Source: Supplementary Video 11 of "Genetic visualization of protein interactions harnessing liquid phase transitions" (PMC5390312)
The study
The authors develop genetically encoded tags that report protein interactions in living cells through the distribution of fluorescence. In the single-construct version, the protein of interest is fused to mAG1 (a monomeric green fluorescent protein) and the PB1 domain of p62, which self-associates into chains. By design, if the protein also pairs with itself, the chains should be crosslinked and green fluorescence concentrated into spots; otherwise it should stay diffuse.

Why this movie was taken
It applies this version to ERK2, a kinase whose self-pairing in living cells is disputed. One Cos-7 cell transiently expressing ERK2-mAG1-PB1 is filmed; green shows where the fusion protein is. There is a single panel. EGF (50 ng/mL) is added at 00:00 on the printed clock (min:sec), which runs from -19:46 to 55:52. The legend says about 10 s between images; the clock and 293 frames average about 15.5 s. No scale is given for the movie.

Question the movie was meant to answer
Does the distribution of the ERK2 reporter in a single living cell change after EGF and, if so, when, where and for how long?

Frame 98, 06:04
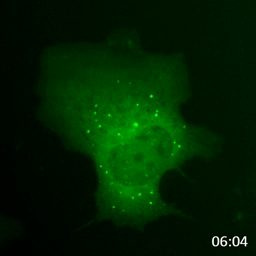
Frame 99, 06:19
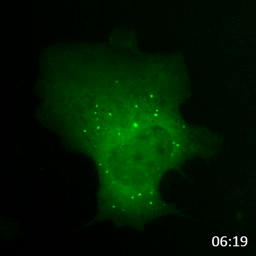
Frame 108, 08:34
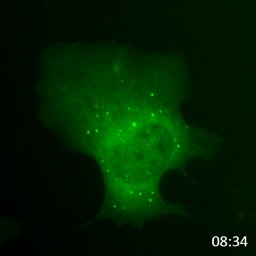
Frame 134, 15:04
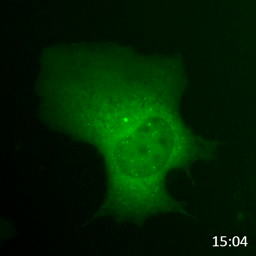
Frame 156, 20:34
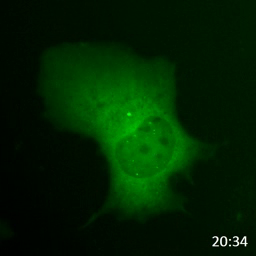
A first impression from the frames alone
ERK2 reporter clusters appear later in the nucleus and outlast the cytoplasmic ones. Frames: cytoplasmic spots appear around 02:03-02:33, peak near 5-6 min and are mostly gone by 15:04. Fine specks inside the nuclear outline emerge around 5-7 min, are clearest at about 10-17 min inside a crisp nuclear border, and fade mostly by 28-33 min. The two pools therefore run on different clocks. Established: ERK2 enters the nucleus after phosphorylation, and phosphatases differ between compartments. Inference: the clusters may read compartment-specific ERK2 activity or pairing, or PB1 chains may dissolve more slowly in the nucleus. Nuclear pairing would be unexpected if ERK dimers are mainly cytoplasmic.

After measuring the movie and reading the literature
ERK2 nuclear specks form later in one cell
In one of two filmed cells given EGF, the ERK2 reporter gathered into bright cytoplasmic spots within about 3 minutes that were mostly gone by 15, while a few fainter specks inside the nuclear outline built up only from about 5 minutes, peaked at 10-13 and faded more slowly.

Three tests this finding needs cannot be run on these files: depth, because imaging is wide-field; pairing, because there is no dimer-deficient or inhibitor movie; and nuclear ERK activity in the same cell. The one repeat that could be examined went against it: the companion movie of the same construct, with far more cytoplasmic spots, shows no clear nuclear wave. The claim therefore covers 1 of 2 cells.

ERK2 is thought to pair, when it pairs at all, on cytoplasmic scaffolds. The source paper uses a reporter that condenses into spots when ERK2 pairs and reports them as predominantly extra-nuclear.

In this cell the timing difference is real at the level of counts. After the nucleus was registered, cytoplasmic spots reached half-maximum at 2.6 min after EGF, peaked at 5.6, halved by about 13 and fell to a fifth by about 15. About 7-10 nuclear specks reached half-maximum at 6-8 min, peaked at 10-13 and halved at 18-22. The order held at every detection threshold, and a ring just outside the nucleus behaved like the rest of the cytoplasm. The late rise is firmer than the slow fade: per-speck offsets were not significantly different (p = 0.07; brightness-matched 0.12), only 6 of 15 nuclear tracks passed 18 min, the nuclear outline drifts late in the movie, and the faintest specks include background.

Nuclear position is likely but unproven. Specks moved with the nucleus (11 of 12 tracks), whereas perinuclear cytoplasmic spots did not (13 of 28). Avoidance of nucleoli was only a trend. The nuclear rim sharpened during the rise, a sign of focus or shape change, yet specks appeared at a sharpness that showed none before EGF and faded while the rim was still sharp.

The plainest reading, untested here, is the known delay between cytosolic and nuclear ERK signalling. The nuclear share of reporter peaks near 13 min, and FRET sensors in another cell type show cytosolic activity peaking at 4-5 min and nuclear activity building over about 20; a different EGF study finds both transient. Slower dissolution of PB1 chains in the nucleus, or import past a clustering threshold, would look the same.

The paper neither describes nor plots the nuclear specks; its panels skip their best window and its curve pools the cell. That curve runs later than my count on the printed clock, which I could not explain. I score this as a modest new case of a known kind.

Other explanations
1. Focus change, or spots on or over the nucleus (about 25%). For: wide-field imaging; rim sharpness rises over 4-17 min and nucleolar contrast falls; nucleolar avoidance not significant. Against: at frame 96 specks are present with rim index 4.1, while before EGF 4.3 showed none; at 25-30 min the rim is still sharp (6.3-5.6) while specks fade; the persistent perinuclear spot keeps its contrast (82-110), though it may lie at another height; specks move with the nucleus. Surface-attached specks are not excluded.
2. Slower droplet assembly or dissolution in the nucleus, a PB1/chromatin property (about 15%). For: specks are small and barely move; two-tag clusters form in nuclei (Supplementary Fig. 2d). Untested.
3. Concentration threshold only, through import (about 10%; overlaps the best account). For: ratio rise. Against: ratio still about 1.3 when specks are gone.
4. Detection bias from dim specks (under 5% for the late rise; more open for the slow fade). Against: threshold sweep. For: brightness-matched offsets p = 0.12.

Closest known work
Nearest: PMC4023404 (passages opened): cytosolic ERK activity peaks at 4-5 min, nuclear activity accumulates over about 20 min. Same: cytosol first, nucleus later. Differs: 3T3 cells, PDGF/FGF-2, FRET activity with little decline. Left as new: only that an ERK2 clustering reporter shows such an order, with decay, in one Cos-7 cell.
PMC7289600 (passages opened): EGF gives transient ERK activity in cytosol and nucleus; partly contrary.
PMC11792999 (passages opened): ERK dimers form on cytoplasmic scaffolds and serve extranuclear signalling.
PMC3314959 (passages opened): ERK phosphatases differ by compartment; no direct effect found in the first 14 min.
PMC2823437 (import independent of dimerization; title seen in a reference list only) could not be opened.
Searches found nothing closer.

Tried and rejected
Nucleolar avoidance as proof of nuclear position: trend only. Single-track offsets as proof of slower fading: not significant (p = 0.07 and 0.12; looser set p = 0.047). Video 10 as a repeat: no clear nuclear wave. Video 9 as a control for nuclear droplet dissolution: too coarse. Focus or detection bias as the sole cause of the late rise: not supported.

